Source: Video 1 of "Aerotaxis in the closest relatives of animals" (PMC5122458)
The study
The authors put swimming colonies of the choanoflagellate Salpingoeca rosetta in a microfluidic chamber with a gas channel along each side. Air (20% oxygen) or pure nitrogen flows in each channel and diffuses through the PDMS. They vary oxygen in space and time, track the colonies, and ask whether and how swimming depends on oxygen.

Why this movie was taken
It covers one part of a roughly 3.5 h experiment, in which the air and nitrogen channels are swapped so that the imposed gradient reverses. Top panel: bright-field view of the observation chamber from above, with the gradient running vertically. The colour is not a stain or a measurement: it is overlaid from a computer simulation of oxygen (red/orange high, blue low). Bottom panel: the same simulation in a cross-section of the device. The printed clock runs from 138.00 to 147.99 min of the experiment; 341 frames, about 1.8 s apart if evenly spaced. No scale bar; single cell bodies are about 5 µm across.

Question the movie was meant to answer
Does the distribution or movement of the colonies change when the oxygen gradient is reversed, and if so, how and when?

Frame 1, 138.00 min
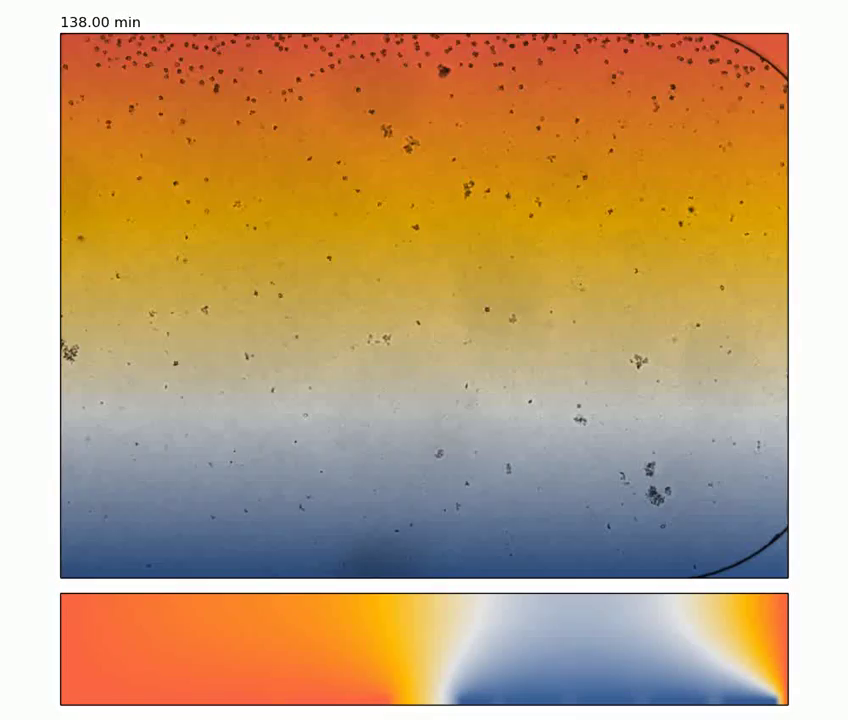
The swimmers are rosette colonies of *Salpingoeca rosetta*, small balls of sister cells held together by a shared matrix. Each cell points a flagellum outward, ringed by a microvillar collar that traps bacteria. The flagellum both draws in food and pushes the colony. In other work, flagella within a rosette beat erratically and without correlation, and their summed thrusts and torques send the colony along a noisy helical path that differs from colony to colony (PMC7616083). A rosette therefore probably cannot steer like a single cell; any bias toward oxygen would have to emerge from many cells adjusting their beating separately. Swapping air and nitrogen tests whether colonies follow oxygen or merely stay at one wall.

At this moment the population is strongly lopsided: roughly three quarters of about 250 compact rosettes crowd into the tenth of the chamber beside the wall that the simulation places at high oxygen, and their number falls steeply away from it. Few compact colonies remain in the oxygen-poor half, where mostly fine specks (probably single cells or debris) and some ragged clumps lie, perhaps stuck to the surface. This fits accumulation toward oxygen before the clip began, but one frame cannot show swimming, nor exclude trapping at the wall; the reversal should separate these.

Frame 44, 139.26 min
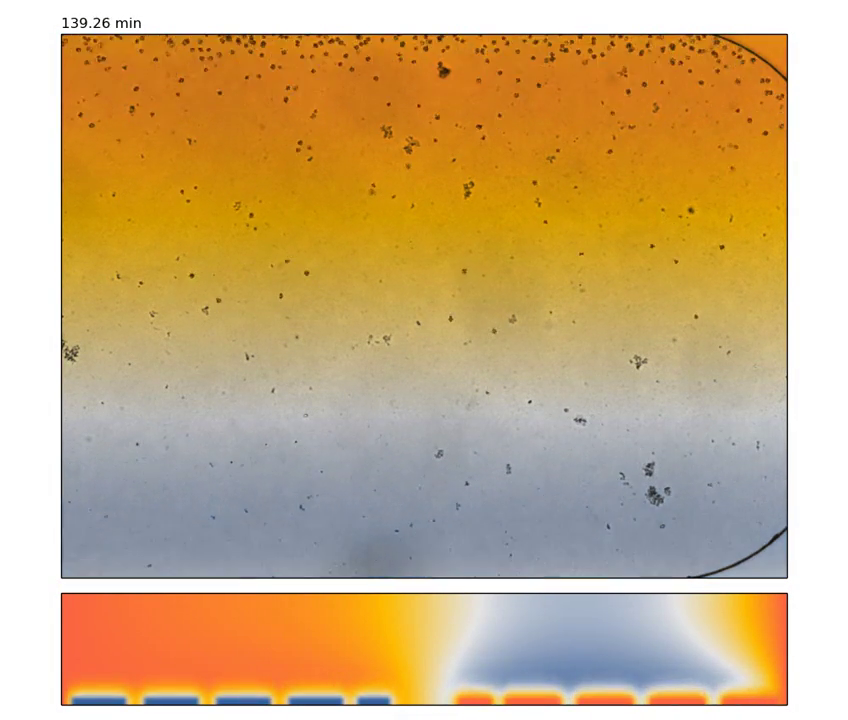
The rosettes still hold their old distribution, because the gas swap reaches them only at the very end of this interval. The simulated channels exchange air and nitrogen at about 139.1 min. By 139.26 min the imposed oxygen has fallen at the crowded wall and risen at the opposite one. The crowded side is still much the richer overall, but across the crowd itself the simulated gradient has flattened and is just beginning to point inward, so these colonies now have almost no local cue. Their staying put for these few seconds does not yet count against oxygen-following.

The crowd is not a static deposit: individual rosettes swim several colony diameters within 20 s while the band persists, and before the swap those a little further in headed mostly back toward the rich wall. That is expected if swimming colonies continually leave and return. By contrast, the ragged clumps and most specks in the oxygen-poor half keep their places, supporting the idea that they are attached or inert and making them useful fixed references. Trapping of swimmers at the wall remains possible until colonies are seen to leave it.

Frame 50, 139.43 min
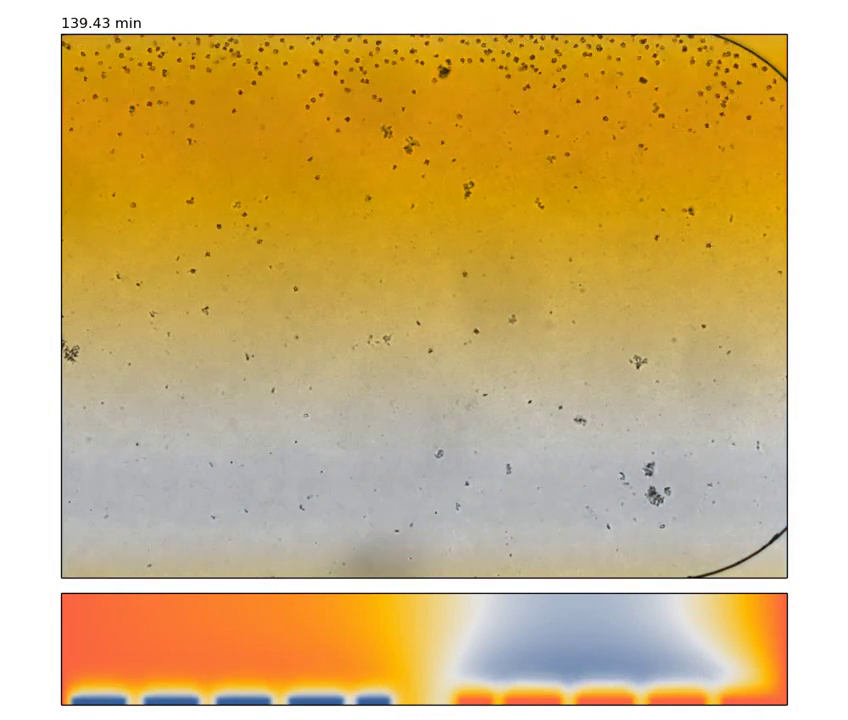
The crowded rosettes are now leaving the wall. Within about ten seconds, their tight row along it loosens into a broader band reaching several colony diameters into the chamber, though many remain close to the edge. The simulation offers a likely cue: oxygen at this wall has dropped below that just inside the chamber, so the local gradient points inward although this side is still richer than mid-chamber.

This quick release argues against permanent trapping. Bulk flow is unlikely because rosettes further in are mostly still swimming the opposite way, toward the old wall, while those at the wall move off it. The two groups therefore close on the strip where the simulation now places its oxygen maximum. Probably each colony's cells alter their beating as they sense oxygen rise or fall, biasing its path. However, random swimming after attraction is lost would also spread a crowd away from a wall, so continued net migration is needed to show directed movement.

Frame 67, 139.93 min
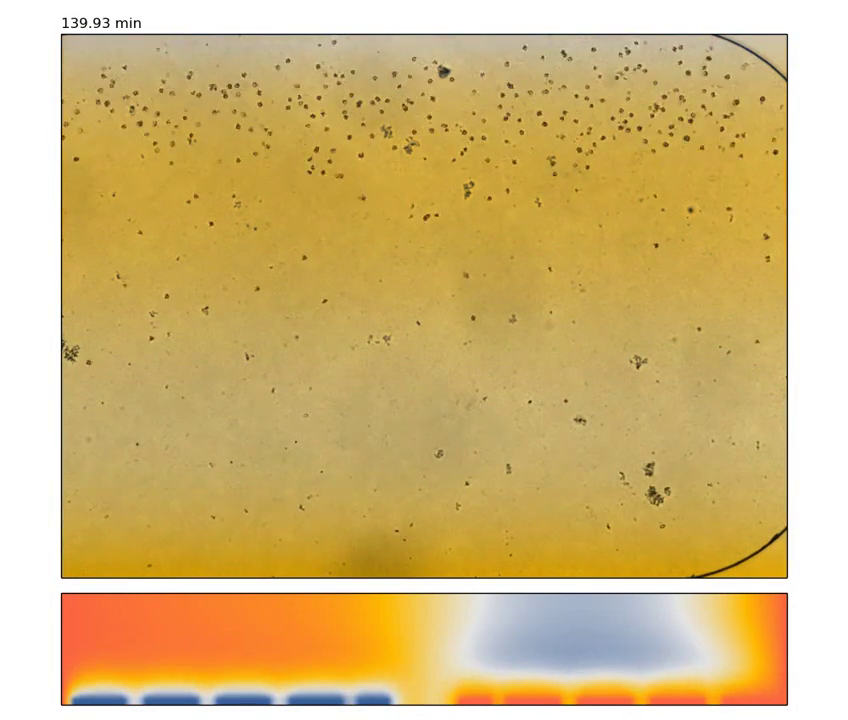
The crowd is now migrating away from the wall as a body, which random spreading alone does not readily explain. Over about 30 s the densest part of the rosette band moves inward by several colony diameters, and the strip beside the wall is left almost empty. Colonies that had merely lost their attraction would diffuse outward while staying densest at the wall. More than four fifths of those nearest the wall head inward, whereas rosettes ahead of the band at first keep heading back toward it or show no clear net direction, so flow again looks unlikely.

In the simulation, oxygen is now lowest right at this wall and rises inward to a broad local maximum, with a poorer zone separating it from the newly rich far wall. The rosettes are thus moving up the gradient around them, probably without any cue from the far side. The likely mechanism is a biased walk, in which each cell adjusts its beating to oxygen and slightly bends the colony's noisy path. Crowd members swim only about a tenth faster than before the swap, so a rise in speed can contribute little.

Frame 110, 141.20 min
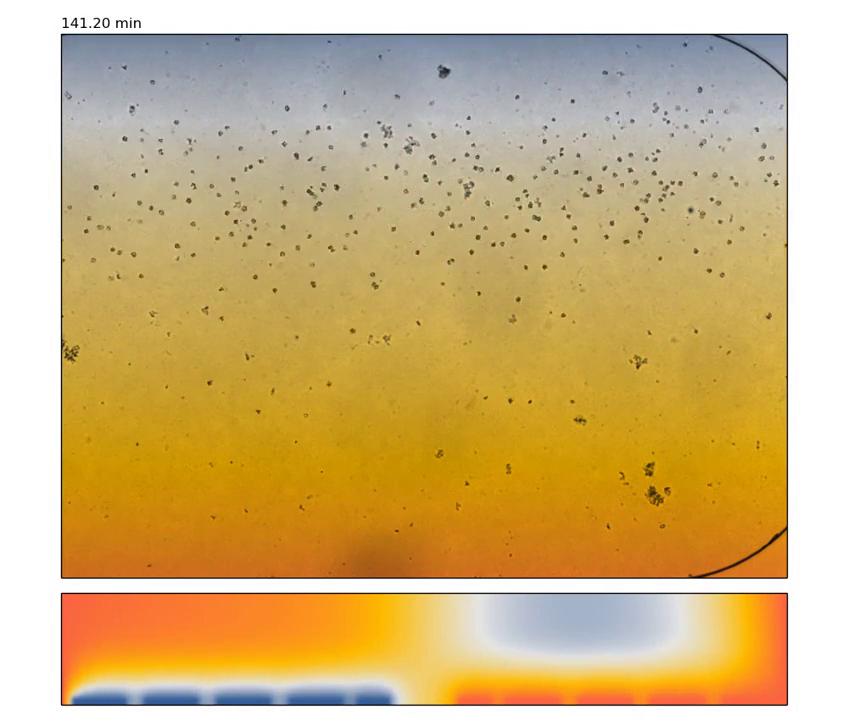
The rosettes keep migrating toward oxygen, and the whole gradient now supports that direction. In the simulation the poorer mid-chamber zone fills in early in this interval, so oxygen rises continuously from the old wall to the far one. Over about 76 s the densest part of the band advances steadily by more than ten colony diameters. It passes attached clumps that had lain near its leading edge and reaches the region of the former local maximum, where it shows no sign of stopping.

The band also widens: some rosettes lead, others lag in the oxygen-poor strip, and the far third is still nearly empty of them. This looks like drift plus random spreading, as expected if each colony follows a noisy path with a modest oxygen bias. Differences in size or flagellar arrangement probably add to the spread. Faster swimming in low oxygen could help clear the wall, but alone it does not easily explain the sustained advance of the peak.

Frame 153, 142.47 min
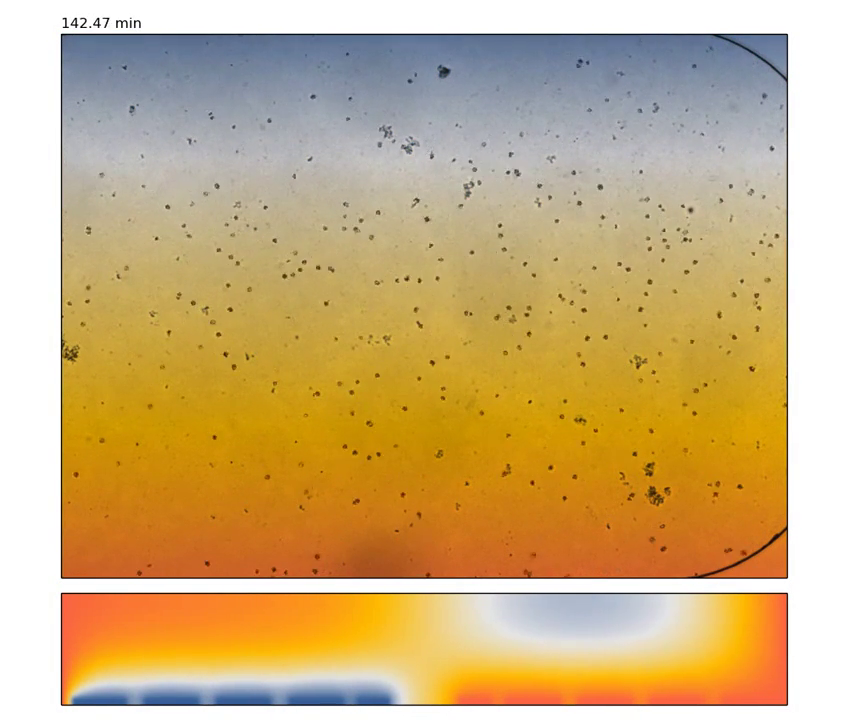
The rosettes keep moving up the oxygen gradient, and the first have now reached the newly oxygen-rich wall, where about ten sit close to the edge by the end of the interval. The far third, almost empty of swimmers 76 s ago, now holds many compact colonies, while about half of the population lies in the middle third.

The migrating band has lost its sharp peak and stretched across most of the chamber, with stragglers still scattered in the oxygen-poor part. Random spreading clearly contributes, but the strip beside the old wall stays sparse instead of refilling, so the population is still drifting toward oxygen. That drift is substantial: net progress is about a third of swimming speed in the old half and about half among the leaders.

The dispersion suits a clear bias acting on noisy, spiralling paths in colonies of unequal vigour. Leaders swim roughly half again as fast as laggards and hold straighter headings toward oxygen. In other work, rosettes of similar size differ greatly in how they swim (PMC7616083), so lasting differences are likely, although local oxygen could also affect speed. Whether colonies are retained at the rich wall is not yet shown.

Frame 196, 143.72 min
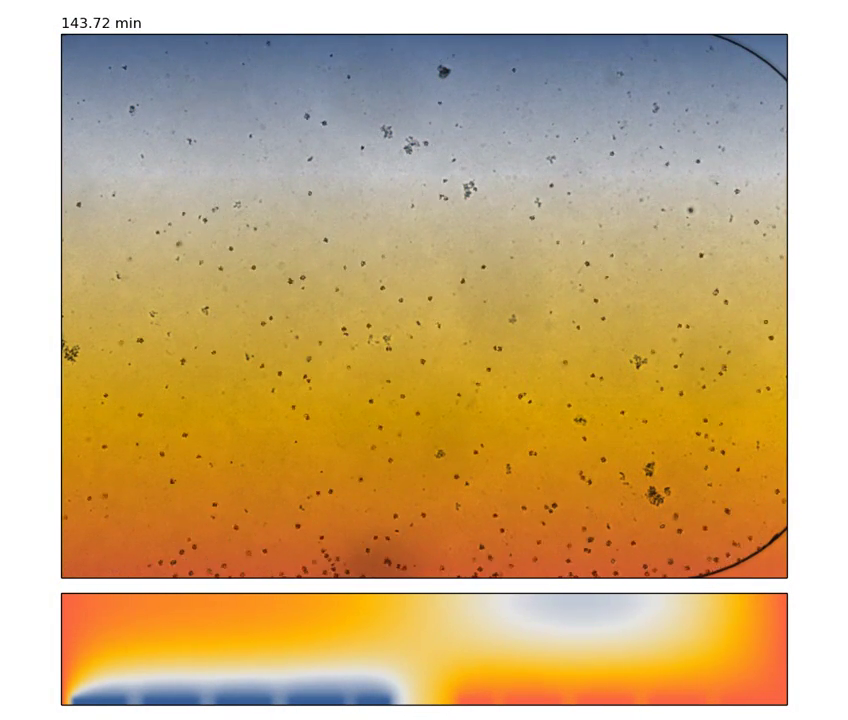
The rosettes are now gathering at the newly oxygen-rich wall, so the population is rebuilding its original lopsided distribution on the opposite side. Over 75 s the roughly ten colonies near that edge become several dozen, arriving steadily, while mid-chamber thins and only stragglers remain in the oxygen-poor part. The attached clumps have not moved.

The simulated gradient hardly changes in this interval, yet migration continues. Colonies therefore probably respond to oxygen differences they meet along their swimming paths, not just to the swap itself. Nor do they stop at intermediate oxygen: the densest zone now forms where the simulation places the highest level.

Arrivals exceed departures at the rich wall. Swimmers can linger at any surface, but the old wall stays sparse, so surface trapping alone cannot explain the crowd. The new band is still looser than the first, probably because laggards are still arriving and random swimming carries some colonies back out against a modest bias.

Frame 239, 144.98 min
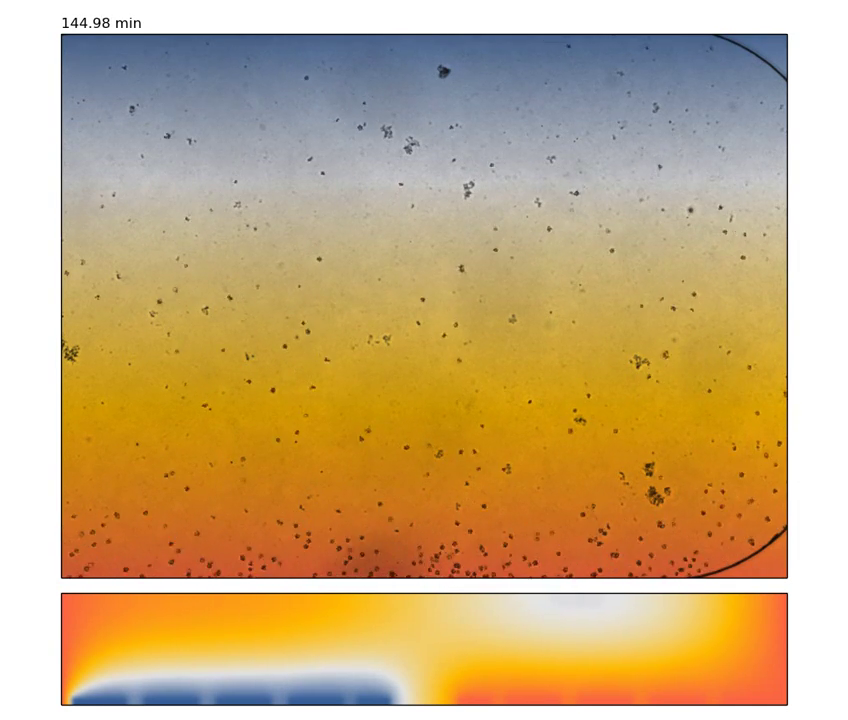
The rosettes are now mostly gathered near the new oxygen source, and the migration is changing from a crossing into retention. Over about 76 s mid-chamber keeps thinning and the crowd at the rich wall grows steadily, while stragglers remain in the oxygen-poor part and the attached clumps keep their places. Simulated oxygen within the chamber barely changes, so these arrivals continue a response to a standing gradient.

Retention, left open earlier, now looks real but dynamic: individual colonies in the crowd keep changing position, yet the band persists and fills. It reaches several colony diameters off the wall, rather than forming only a row against it, which fits rosettes that wander away and are biased back better than colonies simply stuck to the edge. Its depth probably reflects a balance between oxygen-directed drift and random spreading. The crowd shows no retreat from the richest zone, so these colonies do not appear to avoid oxygen near air level.

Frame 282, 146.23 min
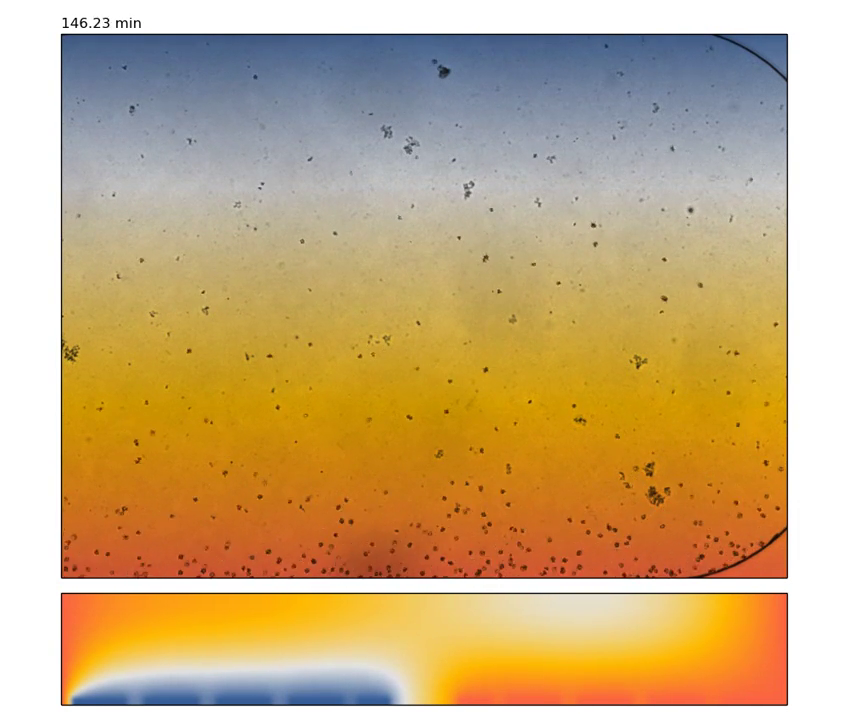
The rosettes are approaching a new steady distribution at the oxygen-rich wall, with the crowd still filling but more gradually than during the crossing. Over 75 s the band becomes somewhat denser, including along the curved end of the wall, while mid-chamber thins only a little. Simulated oxygen in the chamber is almost unchanged, so the slowdown probably means that few laggards remain and that departures increasingly offset arrivals.

Individual colonies within the band keep swimming several colony diameters in 20 s with almost no net drift, and the crowd still thins out gradually rather than ending sharply. Rosettes still on their way from mid-chamber continue to make net progress toward it at about a quarter of their swimming speed. Together these support the earlier idea of a balance between oxygen-directed drift and random swimming.

A scattering of compact, moving rosettes persists in the poorer half, so low oxygen has not stopped them all from swimming. They swim about a third slower than the crowd yet still edge toward oxygen. That suggests many are weak swimmers left behind by the migration, though slowing by low oxygen and wanderers from the crowd remain possible.

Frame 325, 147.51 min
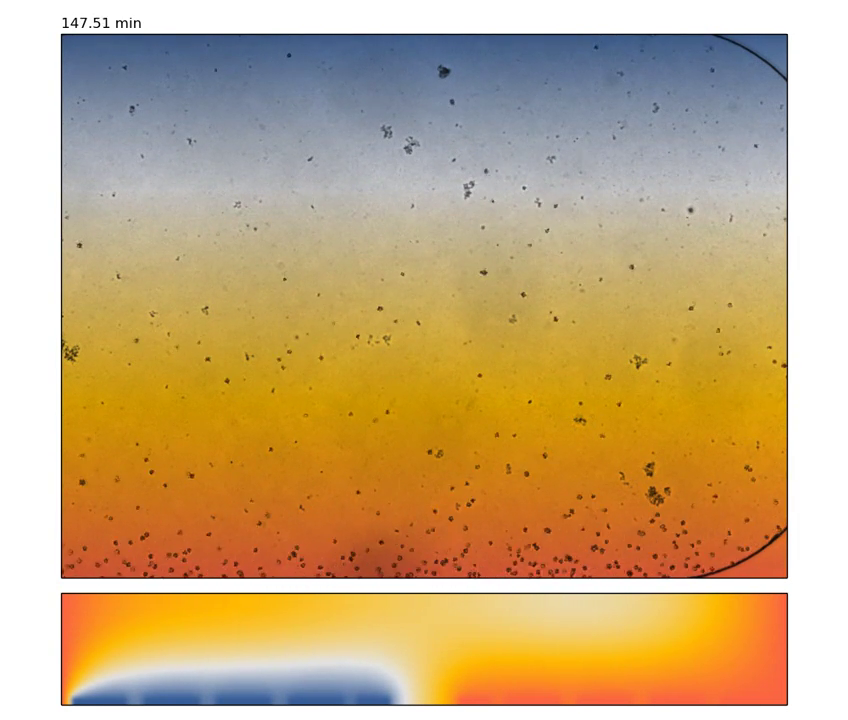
The rosettes now hold a nearly steady distribution at the oxygen-rich wall. Over about 76 s, the crowd's density and depth change no more than they fluctuate from moment to moment, and simulated oxygen in the chamber is essentially constant. The filling seen earlier has therefore largely levelled off, about 8.5 min after the swap.

The steadiness belongs to the population, not to its members: rosettes within the band and at its inner fringe keep changing position, while the attached clumps stay put. Departures must roughly balance arrivals. In a drift-and-spreading picture, the band's depth of several colony diameters reflects how strongly random swimming competes with the oxygen bias.

The scattered rosettes in mid-chamber and the poorer half also keep moving, with no clear fall in number and much less net progress toward oxygen than during the crossing. Some are thus probably the sparse tail of this balance rather than laggards still to arrive. Those in the poorer half still swim more slowly than the crowd, so weak swimmers are probably over-represented among them; only long individual tracks could show whether the same colonies stay behind.

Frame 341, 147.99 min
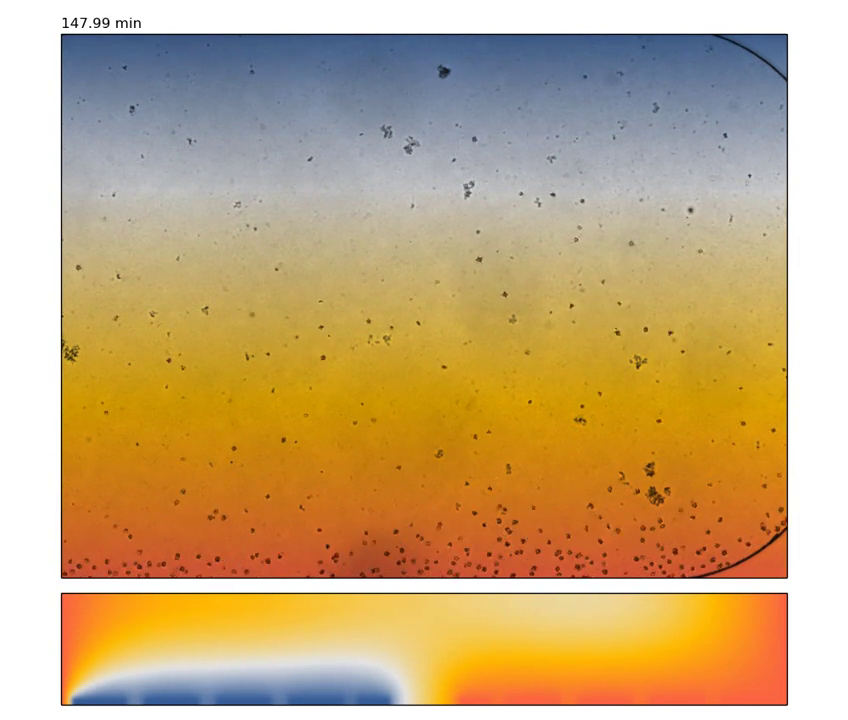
The population stays in its steady state: over these 29 s the crowd at the oxygen-rich wall neither grows nor retreats beyond moment-to-moment fluctuation, with simulated oxygen unchanged. Rosettes keep trading places within the band, others cross mid-chamber and the poorer half in various directions, and the attached clumps remain fixed.

Taken together, the clip shows the colonies following the reversed gradient. They left the old wall within about 20 s of the simulated swap, crossed as a broadening band, and rebuilt the crowd opposite within about 8 min. A fixed preference for one wall cannot explain this, and bulk flow would not have moved rosettes in opposite directions toward the first oxygen maximum.

How a rosette, which has no central control, achieves it remains unresolved here. Each cell probably adjusts its flagellar beating to the oxygen changes it meets, biasing the colony's noisy turning enough to convert a third or more of its swimming into net progress during the crossing. Staying near oxygen probably helps sustain respiration and the ATP that powers beating and feeding. Testing the steering mechanism would require long individual trajectories, and the oxygen values remain simulated.

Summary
*S. rosetta* rosettes are sister cells held in a shared matrix, each beating its own flagellum. In other work the flagella beat without coordination, giving noisy helical paths that differ between colonies (PMC7616083); an oxygen bias on such paths could move a population without central steering.

At 138.00 min about three quarters of the roughly 250 colonies crowd along the wall that the simulation places at high oxygen. The gases swap at about 139.1 min. By 139.43 min the crowd is loosening inward while rosettes further in still head for the old wall, so both converge on a local oxygen maximum. By 139.93 min the densest part has moved inward, leaving the wall strip sparse. The rosettes then follow the reversed gradient as a broadening band, about half in the middle third by 142.47 min, with the first at the opposite wall. The crowd builds there through 144.98 min, slows by 146.23 min and is nearly steady from 147.51 to 147.99 min, while individuals keep moving. The final distribution probably balances oxygen-directed drift against random swimming.

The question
Yes. The movie clearly shows that the distribution follows the reversed gradient. The crowd lies at one wall at 138.00 min, has left it by 139.93 min, spans the chamber at 142.47 min and lies at the opposite wall by 146.23 to 147.99 min. Departure begins within about 20 s of the simulated swap, and rebuilding takes about 8 min. Opposite drifts early in the response argue against flow, and a fixed wall preference is excluded. In the study's other clip, admitting air on both sides sends colonies to both walls at once, which a uniform flow could not do.

How they move is answered only partly. Net progress is about a third to a half of swimming speed during the crossing, and the crowd swims only about a tenth faster after oxygen falls, so a bias in direction matters more than a change in speed. How turning changes is not shown. Oxygen is simulated, and this clip contains one reversal and no swap without an oxygen change.

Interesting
1. The crowd begins to leave while its wall is still richer than mid-chamber (139.3 to about 139.5 min), just as oxygen there drops below that a few colony diameters inward. Colonies may respond to local or recent oxygen change rather than overall level. Fairly sure of the timing, less of the cue, since oxygen is simulated. Test: measure oxygen with a sensor dye while tracking colonies through steps and ramps.

2. Colonies spread widely while crossing: leaders swim roughly half again as fast as laggards, and rosettes left in the poorer half at the end swim about a third slower than the crowd. This could be lasting differences in size or vigour, slowing by low oxygen, or chance. In the other clip colonies swim about as fast under nitrogen as in air, favouring lasting differences. The spread is clear; its cause is uncertain. Test: track the same colonies through repeated reversals, and ask whether leaders remain leaders and whether size predicts drift.

3. The final crowd fills the richest zone, with no preferred intermediate level visible. Colonies may not avoid air-level oxygen, or may be following aerotactic prey bacteria. Confident about position, unsure about cause. Test: extend gradients above 20% oxygen, and repeat with non-motile or depleted bacteria.

